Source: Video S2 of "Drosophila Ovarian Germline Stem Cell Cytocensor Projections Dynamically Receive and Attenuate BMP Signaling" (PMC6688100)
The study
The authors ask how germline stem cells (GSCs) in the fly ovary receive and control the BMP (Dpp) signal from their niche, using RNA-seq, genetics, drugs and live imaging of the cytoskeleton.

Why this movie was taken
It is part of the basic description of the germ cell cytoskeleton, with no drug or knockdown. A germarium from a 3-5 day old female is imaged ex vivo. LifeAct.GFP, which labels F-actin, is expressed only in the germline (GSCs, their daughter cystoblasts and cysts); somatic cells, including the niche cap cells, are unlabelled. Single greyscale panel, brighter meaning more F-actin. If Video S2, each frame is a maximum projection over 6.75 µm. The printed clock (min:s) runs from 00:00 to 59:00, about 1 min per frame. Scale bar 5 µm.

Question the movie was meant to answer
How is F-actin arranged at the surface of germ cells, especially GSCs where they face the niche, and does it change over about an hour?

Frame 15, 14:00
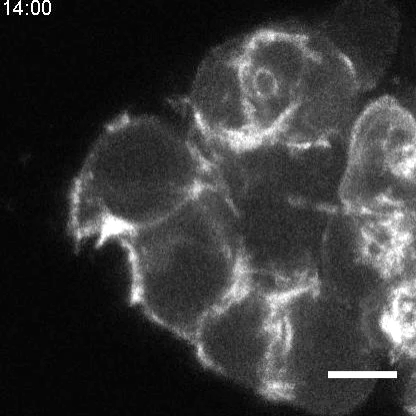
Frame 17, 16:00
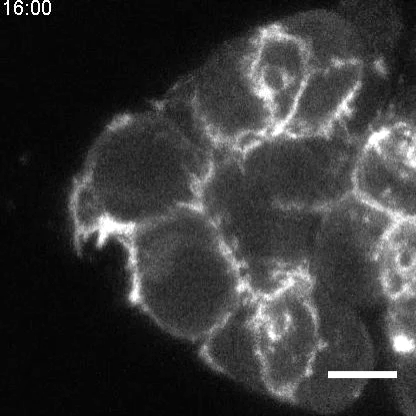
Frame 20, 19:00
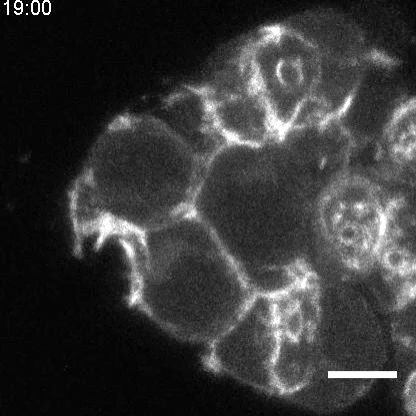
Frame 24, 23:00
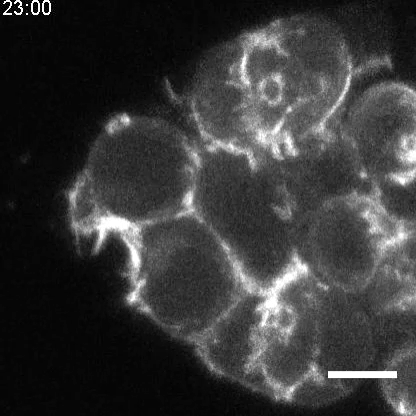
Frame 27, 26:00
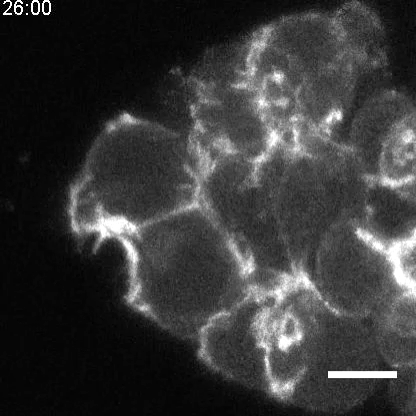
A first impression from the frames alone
A germ cell outside the notch sends wispy actin strands forward for about 25 minutes, then becomes smooth. Seen: from 14:00 thin strands leave the niche-ward outer edge of the upper cluster and run into unlabelled space above the upper GSC. They are hair-like at 20:00-21:00, hooked at 23:00, forked at 25:00, and ragged again at 33:00-37:00, reaching roughly 2-4 µm. By 40:00 a thick bar replaces them, and at 47:00-53:00 this front is smooth and convex. The notes follow protrusions only at the notch. Known: GSC actin projections reach for niche Dpp, and a displaced daughter is expected to lose that signal. Inference: a germ cell that has left the niche, or a third GSC seen obliquely, may go through a protrusive phase directed forward along the sheath, either probing for signal or crawling between escort cells and sheath, and then stop. A cell edge ruffling or tilting in the projection could look the same.

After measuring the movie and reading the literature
A fly germ cyst twice pushes a lobe forward
In one fly ovary movie, one group of germ cells behind the stem cells twice pushed forward a lobe of about 1.5 micrometres edged with actin and then withdrew it; short actin spikes on such cells are already described, and here one also pointed away from the niche.

Two limits come first. The movie is a maximum projection, so which cell owns the protrusion cannot be tested, and there is no reporter of signalling or cell fate. What follows rests on one cyst in one germarium.

The upper group of germ cells does become active at its front edge. The front is smooth at first, moves forward by 1.5-2.0 µm in frames 17-23, falls back around frames 28-31, and moves forward again by up to 1.56 µm in frames 33-39. The dip between the two bouts appears in 20 of 20 measurement settings, although frame 30 still shows about 0.8 µm of advance. Three other free edges in the same movie stay within 0.65 µm of their median positions, and drift and brightness are steady. So this is real movement in two bouts rather than one 25-minute phase.

What moves is mainly a lobe. The dark gap above the upper stem cell fills to near stem-cell cytoplasm level and empties again, and much of the 'wispy strand' is the bright rim of that lobe. Free spikes of about 1 µm extend beyond it in 7 of 8 frames 20-27, but in the second bout they are detected only at its start and end. A spike reappears at frame 46, so the activity does not simply stop.

The proposed meaning is not supported. The authors label this group a 2- or 4-cell cyst, not a displaced stem cell. One strand of 2-4 µm also leaves its rear, away from the niche; one strand cannot rule out a forward bias, but there is no positive evidence of probing for signal. The front returns to baseline, so net crawling is not seen either. Ordinary protrusive activity is the likeliest account (about 75%); a cell shifting in depth is the main rival.

In one other testable germarium, shown at two depths in mmc6 and mmc7, a cyst also sends spikes forward. The lobe is not repeated there, and a quiet-then-active phase is not confirmed, because mmc7 does not follow it. mmc8 and mmc4 are not tests.

The source paper already reports transient actin projections on all early germ cells and suggests a link with Dpp. Its Figures 5 and S5G show Tkv on stem-cell projections only. A 2025 paper shows cystoblast cytonemes and lamellipodia-like projections, and tests niche return when the niche is empty. What remains is a detail: a lobe extended twice by one early cyst, cause unknown.

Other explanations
(a) Another germ cell or cell edge entering the 6.75 µm projection, or cluster tilt, about 15%: fits the filled gap and the changing outlines inside the cluster; GSC registration within about 2 px and three steady edges argue against whole-tissue tilt, not against one cell moving in depth. Only z-slices decide. (b) Niche-seeking by a displaced germ cell, about 5%: forward direction fits; the cyst label and 1 rear strand do not. One rear strand cannot exclude a directional bias. No Dpp, Tkv or fate readout here. (c) Crawling between escort cells and sheath, under 5%: the front returns to baseline after the second bout; slower movement over hours is untested. (d) Cortical actin waves with blebbing, known in later cysts, overlaps with the best reading: rounded lobe at frame 33 and repetition fit, spikes fit less well; no myosin or wave measurement. (e) Lateral projection from the roof of the upper GSC: strands join the cluster side in frames 20-24 and 26, but joins are judged in projection. (f) Noise, drift, bleaching or codec: controls argue against.

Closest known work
Nearest: PMC6688100, the source (opened): same cells, label and spike lengths; does not describe a repeated lobe on a cyst. PMC12415295, PNAS 2025 (opened): CB cytonemes in homeostasis, longer and more niche-oriented during dedifferentiation, and Ena at CB lamellipodia-like projections; so broad protrusions outside the niche are known in CBs. It tests niche return in emptied niches; here the niche is occupied. PMC7941016 (opened): same imaging method, cortical actin waves and blebbing in differentiating cysts, one shown 16-cell. PMC3389017 (abstract only): Rac in GSCs. Left as new: a lobe extended and withdrawn twice by an early cyst, n = 1.

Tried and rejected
One continuous 25-min strand phase: replaced by two bouts, with frame 30 as an exception. Purely filamentous reading: the gap fills. Niche-only direction: 1 rear strand by eye; its ridge sum is contaminated by cell borders and unusable. Alternating quiet and active phases: dropped, since mmc7 and early mmc6 do not follow it. Front and rear acting together as a rule: dropped, n = 1. Leftmost-pixel edge detector: unreliable, replaced by row medians and checked over 20 settings. Strand counts in other movies failed twice from a mislocated scale bar. Searches for cyst waves and cyst motility found no closer paper.

